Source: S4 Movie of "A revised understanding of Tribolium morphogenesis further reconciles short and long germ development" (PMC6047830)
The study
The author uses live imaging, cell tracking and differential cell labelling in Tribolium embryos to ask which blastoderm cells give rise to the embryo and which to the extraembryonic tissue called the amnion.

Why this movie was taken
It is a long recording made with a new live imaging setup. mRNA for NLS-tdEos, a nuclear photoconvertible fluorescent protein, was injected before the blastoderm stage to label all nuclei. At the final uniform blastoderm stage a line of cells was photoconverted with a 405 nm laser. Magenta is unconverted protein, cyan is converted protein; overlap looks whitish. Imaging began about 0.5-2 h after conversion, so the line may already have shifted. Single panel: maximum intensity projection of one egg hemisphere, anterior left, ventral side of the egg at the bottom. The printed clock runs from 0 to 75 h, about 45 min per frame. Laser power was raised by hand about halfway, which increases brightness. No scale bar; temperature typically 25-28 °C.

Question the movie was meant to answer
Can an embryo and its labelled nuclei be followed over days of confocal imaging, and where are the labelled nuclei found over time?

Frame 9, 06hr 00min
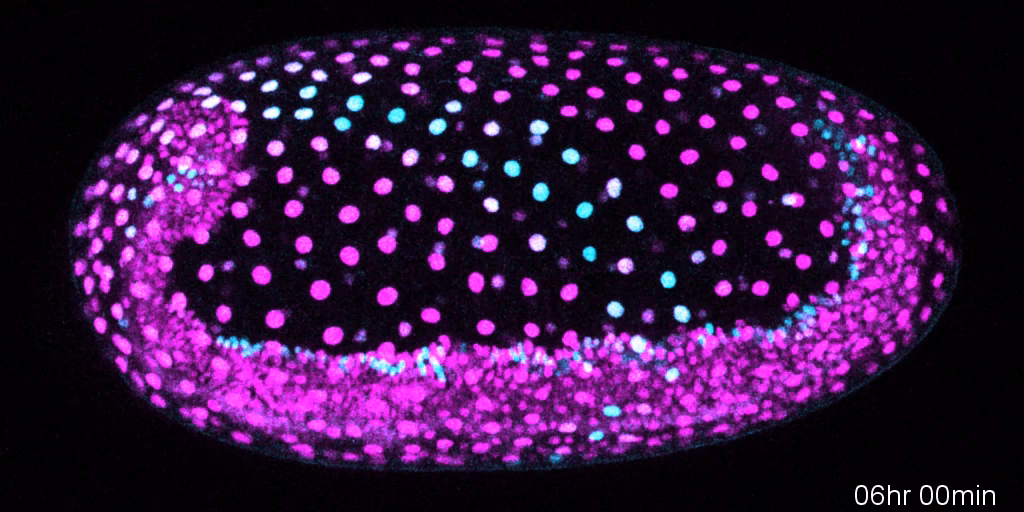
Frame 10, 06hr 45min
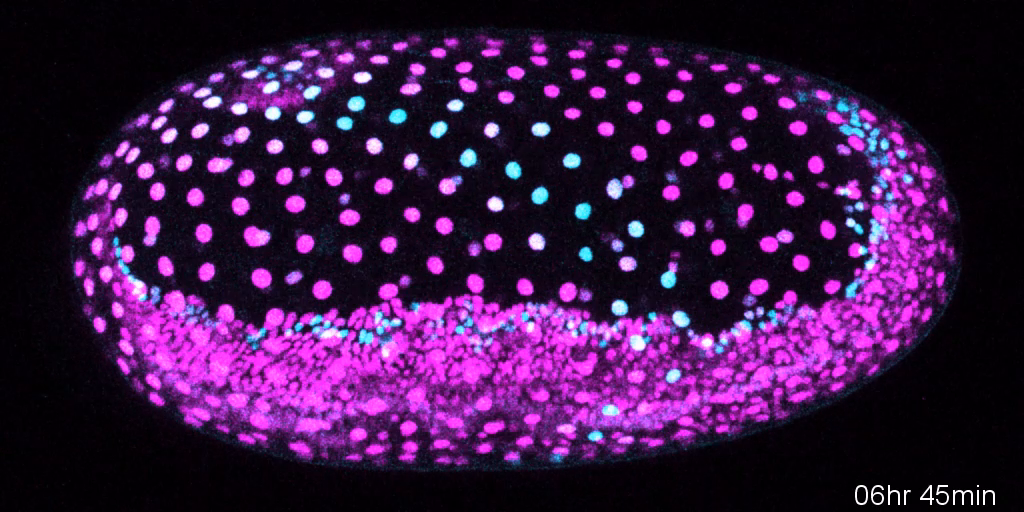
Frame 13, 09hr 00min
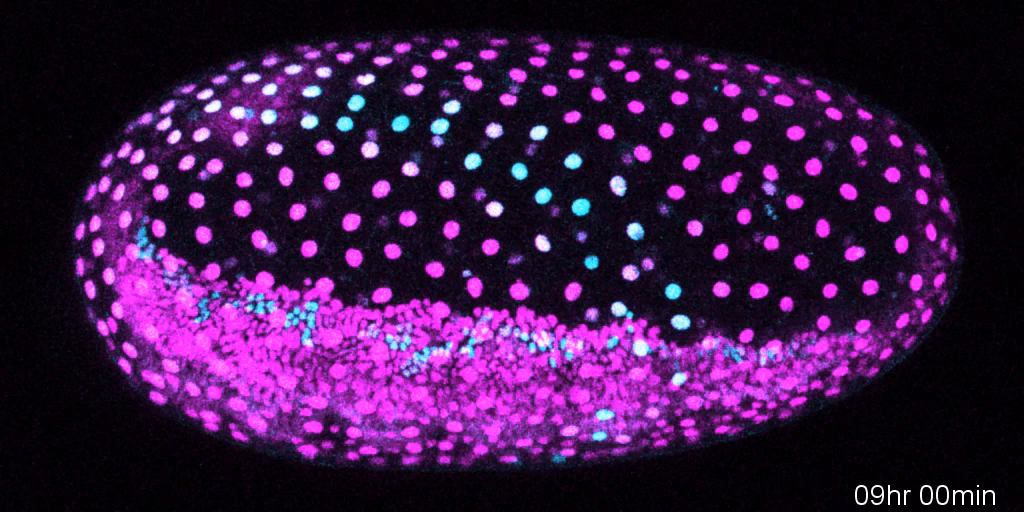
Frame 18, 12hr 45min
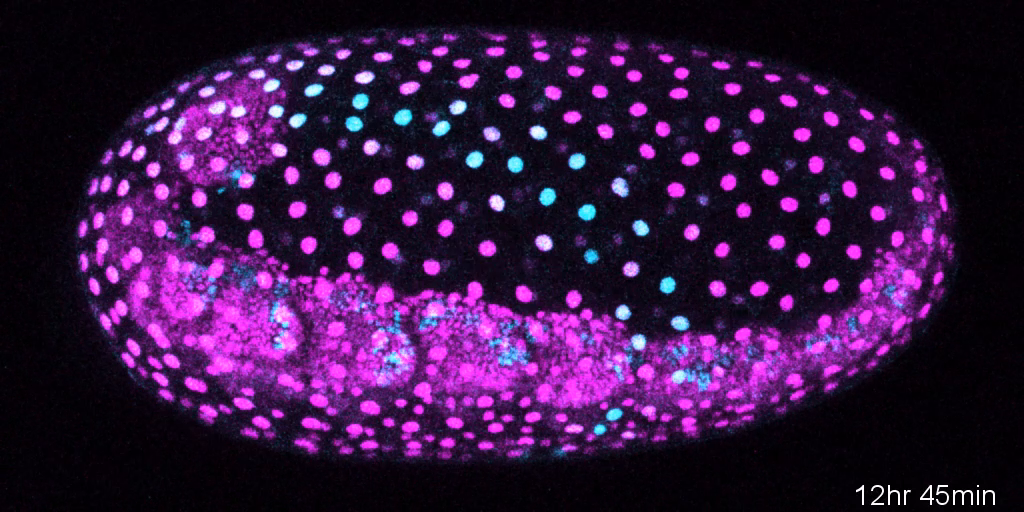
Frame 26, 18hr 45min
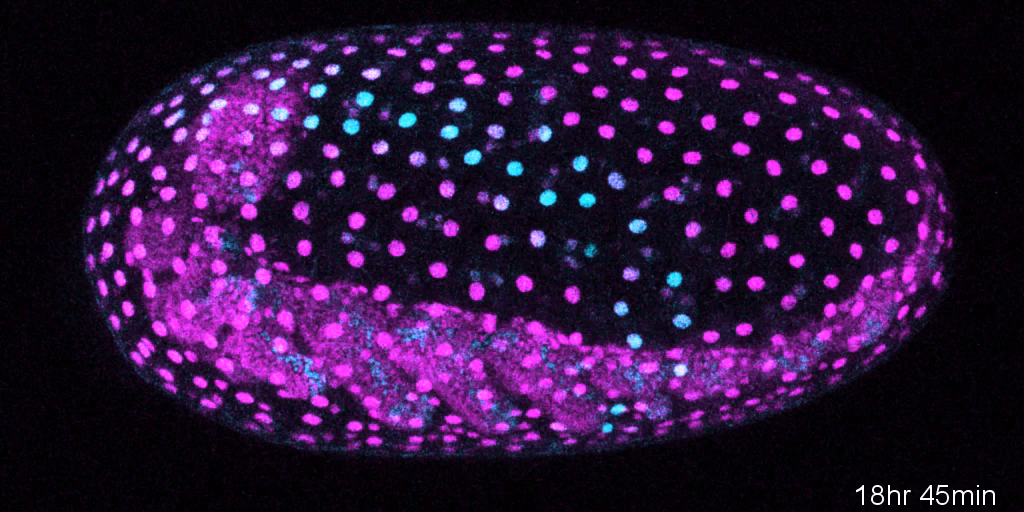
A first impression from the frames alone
Lateral blastoderm descendants that line the germband margin become limb ectoderm. Small converted nuclei line the margin at 06hr 00min, cluster at 09hr 00min, lie in bud rims at 12hr 45min and are carried to the tips of elongating limbs by 16hr 30min to 18hr 45min. This places a lateral blastoderm strip within the embryo, well inside its dorsal limit. Inference: blastoderm cells dorsal to the line must supply the more dorsal ectoderm, so the embryo-amnion boundary would lie farther dorsally than margin position suggests. Groups, not single cells, were followed.

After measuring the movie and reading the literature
Cells from the egg's flank build beetle legs
A stripe of cells marked on the side of one beetle egg first lines the edge of the embryo and then ends up inside its limb buds, which the paper's own cell tracks already draw without naming the limb.

The tests that would settle tissue identity, a section or a limb marker, do not exist for this movie. What follows concerns one embryo in which groups of nuclei were followed, backed by tracks in a second.

The beetle embryo begins as part of a cell sheet round the egg. Here a line of nuclei along the flank was turned cyan, roughly 70 to 90 degrees from the ventral midline in the first frame. The first reader saw its descendants line the germband edge, gather in limb buds and ride to their tips.

That is in the pixels. At 6 h the small cyan nuclei form a thin rim. By 8-9 h unconverted nuclei lie dorsal to them and their median depth has grown from 10-16 to about 39 pixels, although the exact figure depends on how the margin is drawn. By 11-13 h a deep cluster sits in 4 of 4 visible bud positions, and these are carried outward with the buds. Some descendants stay in the body wall, so the strip is not limb alone. Their nuclei are small (5.7 pixels) and crowded, unlike converted serosal nuclei (14.1 pixels) or the sparse amnion nuclei in the paper's dorsal clones.

The second embryo helps more than the first. In S3 Movie, tracked cells enter at the edge, divide, and end in one limb bud, while cells that stay behind do not divide and remain putative amnion. An amnion covering is therefore unlikely. Ectoderm is the likeliest layer, but this is inferred.

How new is it? The broad inference, that the amnion border lies far dorsally, is the paper's central result, measured at about 8% of the circumference at mid-egg from a set of 85 embryos. The narrower point, that such cells enter limbs, is drawn in Fig 2F but not named. The finding is correct and essentially published. What this movie adds is a repeat in several buds of another embryo.

I looked for something beyond that. With margins set by eye, cyan nuclei lay deeper towards the back of each segment in 9 of 9 measurements from 3 segments. A fitted margin kept this in only 2 of 3 segments at frame 16, and before the buds stood out the sign was unstable. That retest is coarse, but it came out against the idea, so I do not claim it; tilt of the buds or hand-set limits may suffice. The author's public raw stacks, sectioned through the buds, would decide both this and the layer. The Parhyale limb lineage is the natural comparison.

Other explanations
1. Amnion lying over the buds (the stated refuter). Against: amnion nuclei are sparse, large and undividing in S3 Movie and in the dorsal clones of S1 and S3 Figs, whereas these are small, crowded and move with the buds. No S4 section excludes it outright. About 3%.
2. Serosal nuclei projected over the buds. A few converted ones exist, but are 14.1 px against 5.7 px and stay nearly in place. About 1%.
3. Limb mesoderm. The label is lateral and mesoderm is ventral (established knowledge), but no section tests it. About 8% for a substantial share.
4. Colour mixing, bleaching or new conversion by imaging. Against: continuity from the line in frame 1, and neighbours stay magenta. About 1%.
5. For the segmental slant only: bud tilt in projection, or windows and margin chosen by eye. A check favours this: the slant is weak or of unstable sign before the buds stand out. About 80%.

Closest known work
PMC6047830 (source, opened) is nearest: same movement, same fate-map conclusion, tracks ending in a limb bud in Fig 2F. Left as new: only the word limb, and its repeat in 4 bud positions of a second embryo.
PMC5929908 (opened, passages only): single-cell lineage of a Parhyale thoracic limb with anterior-posterior and dorsal-ventral compartments meeting at the tip. Crustacean, starts from the germband grid, no amnion question.
PMC5649079 (search result only): genes for limb bud eversion in Tribolium; no lineage described in the opening shown.
PMC7645651, PMC4786423, PMC3828757 (search results only): serosa spreading, amnion and serosa, dorsal closure in Tribolium; no limb fate in the openings shown.

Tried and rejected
Peak spacing from an automatic margin: the trace jumps onto serosal nuclei; only median depths kept. Depth after frame 24: contaminated. Segmental slant: retested before the buds stand out and not upheld; that retest is itself weak, because segment windows were carried back from frame 16 without following tissue movement and have only 6-32 nuclei. Single-cell tracking in S4: not attempted, 45 min steps and crowding. Amnion and serosa overlays: rejected on size and motion. S5-S7 as controls: no limb buds in view.

